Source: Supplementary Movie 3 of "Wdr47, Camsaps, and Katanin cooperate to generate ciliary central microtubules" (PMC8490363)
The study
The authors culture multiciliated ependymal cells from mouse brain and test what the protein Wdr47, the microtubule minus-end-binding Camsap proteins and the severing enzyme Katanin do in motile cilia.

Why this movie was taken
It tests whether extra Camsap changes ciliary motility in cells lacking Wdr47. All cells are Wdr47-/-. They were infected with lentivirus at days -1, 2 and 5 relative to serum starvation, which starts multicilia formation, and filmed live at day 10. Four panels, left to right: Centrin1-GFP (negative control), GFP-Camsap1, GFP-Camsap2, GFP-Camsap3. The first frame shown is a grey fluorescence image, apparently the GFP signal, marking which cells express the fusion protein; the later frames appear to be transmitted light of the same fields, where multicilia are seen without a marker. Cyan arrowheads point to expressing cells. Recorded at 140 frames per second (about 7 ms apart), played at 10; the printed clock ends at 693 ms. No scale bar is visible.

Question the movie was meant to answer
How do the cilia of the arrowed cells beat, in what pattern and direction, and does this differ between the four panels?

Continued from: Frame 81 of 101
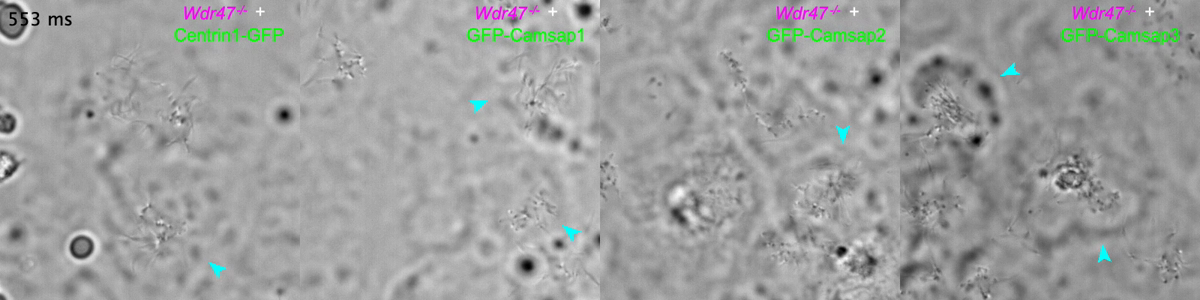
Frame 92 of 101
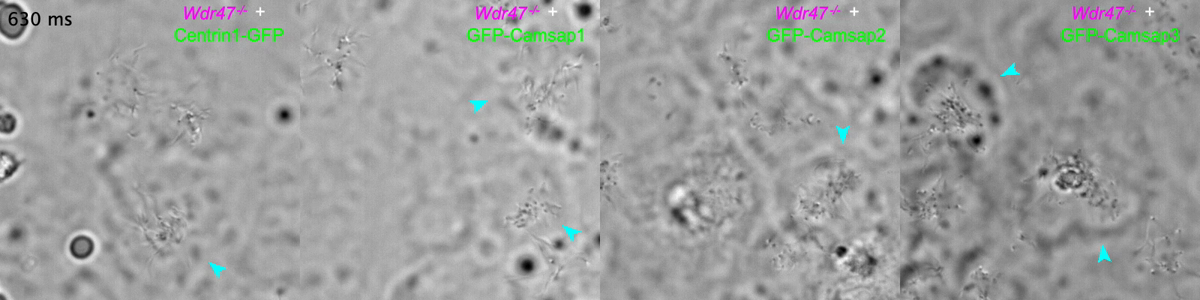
The control cells' cilia repeat whole-tuft postures after one cycle, so beating without Wdr47 is rhythmic even though cilia within a tuft are out of phase. In the arrowed Centrin1-GFP tuft, cilia fan out at 567 ms. A kinked shaft then stands on the starting side at 581 ms, forked shafts cross toward the neighbour at 595-602 ms, and a similar fan returns at 616 ms. The nearer neighbour also recurs after about 49 ms: its cluster with a trailing shaft at 553 ms resembles that at 602 ms, and its flattened form at 581 ms resembles 630 ms. Both cells therefore run near 20 Hz here, probably reflecting similar dynein activity, without showing that they are coupled. The postures match only approximately, as expected when many rotating cilia drift slightly in phase.

The upper GFP-Camsap3 cluster is compact at 574-588 ms, draws out into slanting shafts by 602 ms and shortens again by 630 ms, one more shared cycle. The arrowed Camsap1 cilia reorient. The long Camsap2 shafts are out at 560-567 ms, withdrawn at 581-602 ms and out again by 609-623 ms, so they too share a stroke.

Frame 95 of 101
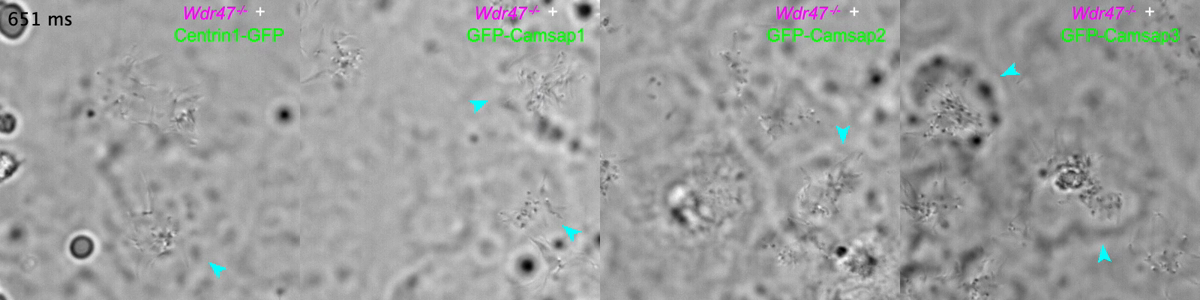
The control's cilia repeat the outward half of their loop, so at least one group follows a reproducible path. In the arrowed Centrin1-GFP tuft, two wavy shafts at 630 ms converge into a long kinked bundle toward the neighbour by 637 ms. By 644 ms a straighter shaft remains, about 49 ms after the same stage at 595 ms, and at 651 ms it is upright and fainter, with two dark, foreshortened spots at its foot that have begun to shift back toward the starting side. This matches the sweep and turn of 490-511 ms and supports rotation. Meanwhile the rest of the tuft foreshortens into dots and short radiating shafts, still out of phase.

The upper GFP-Camsap3 cilia stay tightened into a compact cluster through 637-651 ms, the other end of their shared stroke. The upper arrowed Camsap1 shafts splay from a shared slant. Some Camsap2 cilia extend thin shafts from one edge of their tuft while the long shafts at the other edge are withdrawn, the same half-cycle alternation as before.

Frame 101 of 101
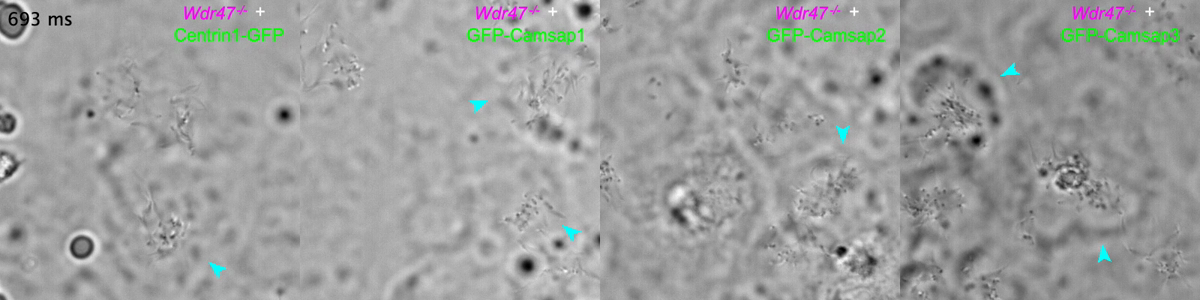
The control's cilia go round once more, and the crossing between sides is visible. In the arrowed Centrin1-GFP tuft, the foreshortened spots of 651 ms have moved back toward the starting side by 658 ms, rise there as a bend at 665-672 ms, cross as a kinked shaft at 679-686 ms and converge into a forked bundle by 693 ms, about 49 ms after the upright shaft of 644 ms. The rest of the tuft curls into arcs at 672-679 ms and then foreshortens. This repeated closed path indicates rotation of the group at about 20 Hz.

The upper GFP-Camsap3 cilia slant together from 658 ms and shorten by 693 ms. The long Camsap2 shafts lie out at 665-679 ms and are withdrawn by 693 ms. The Camsap1 cilia reorient without one shared phase.

Dyneins thus drive beating in all four panels without Wdr47. The upper Camsap3 cell and the Camsap2 cell show regular two-way strokes, which suits planar beating, whereas a control group rotates. Few cells were filmed, and central pairs cannot be seen here, so how the pattern changed remains an inference.

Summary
Motile cilia beat when axonemal dyneins slide the outer doublets, and the central pair normally helps confine that bending to a planar stroke. Cultured ependymal cells without Wdr47 lack the central pair (PMC11781205), and its loss turns mammalian multicilia from whip-like to rotatory beating (PMC12979858). Here the Wdr47-/- cells still built multicilia, which moved in all four panels throughout 0–693 ms, so neither cilium formation nor dynein activity requires Wdr47. In the arrowed Centrin1-GFP cell, cilia cycled about every 49 ms (20 Hz), out of phase across the tuft. One group repeatedly swept across, foreshortened, crossed back on the other side and rose again (for example 476–525 and 644–693 ms), a closed, clockwise path as seen here. The upper GFP-Camsap3 cilia alternated together between near-parallel shafts and compact clusters every 63 ms (16 Hz), their axis swinging through about 25 degrees without turning full circle. The arrowed Camsap2 cell's long shafts went out and back along one line every 56 ms (near 18 Hz). The upper Camsap1 cilia recurred at about 84 ms (12 Hz), the lower Camsap3 tuft at 98 ms (10 Hz) and the lower Camsap1 tuft near 5 Hz.

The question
The movie largely answers this. At least one control group rotates (frames 70–77 and 94–101), while the upper Camsap3 cell (frames 22–40) and the Camsap2 cell (frames 10–19) beat back and forth, largely in phase or half a cycle apart. The upper Camsap1 cilia sweep mostly straight tracks but at different phases, so they are probably planar without being synchronised; the lower Camsap1 and Camsap3 tufts are less clear. In the paper's other movies, wild-type cilia leave straight tracks and Wdr47-/- cilia leave rounded ones, which supports these readings. An unarrowed cell beside the lower Camsap3 cell rotates in the same field (frames 2–22), so the field alone does not impose planar beating. With one or two arrowed cells per panel, I cannot rank the three Camsaps.

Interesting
First, the control group and that unarrowed cell rotate in the same sense. Node cilia, which lack a central pair, also rotate one way, so axoneme handedness may set it. I am fairly sure of the shared sense but have only two cases; tracking labelled tips in many cells would test it.

Second, the Camsap cells' pattern approaches wild type while their rate does not: about 5–18 Hz, against about 28 Hz for wild-type cells in Supplementary Movie 1. Their central pairs might form yet lack some projections, but unarrowed neighbours in these panels are also slow (about 7–10 Hz), so temperature or culture condition could explain it. Confidence is low. Filming genotypes side by side and staining for Hydin or Spag6 would separate these.

Third, the most synchronous Camsap3 tuft sits in a rounded, granule-edged cell, so crowding might help align its cilia, and GFP-Camsap3 in the lower cell spreads well beyond the tuft, probably on cytoplasmic microtubules. Comparing expressing and non-expressing cells of matched shape, with basal-foot orientation and electron microscopy of central pairs, would distinguish axonemal from anchoring effects.

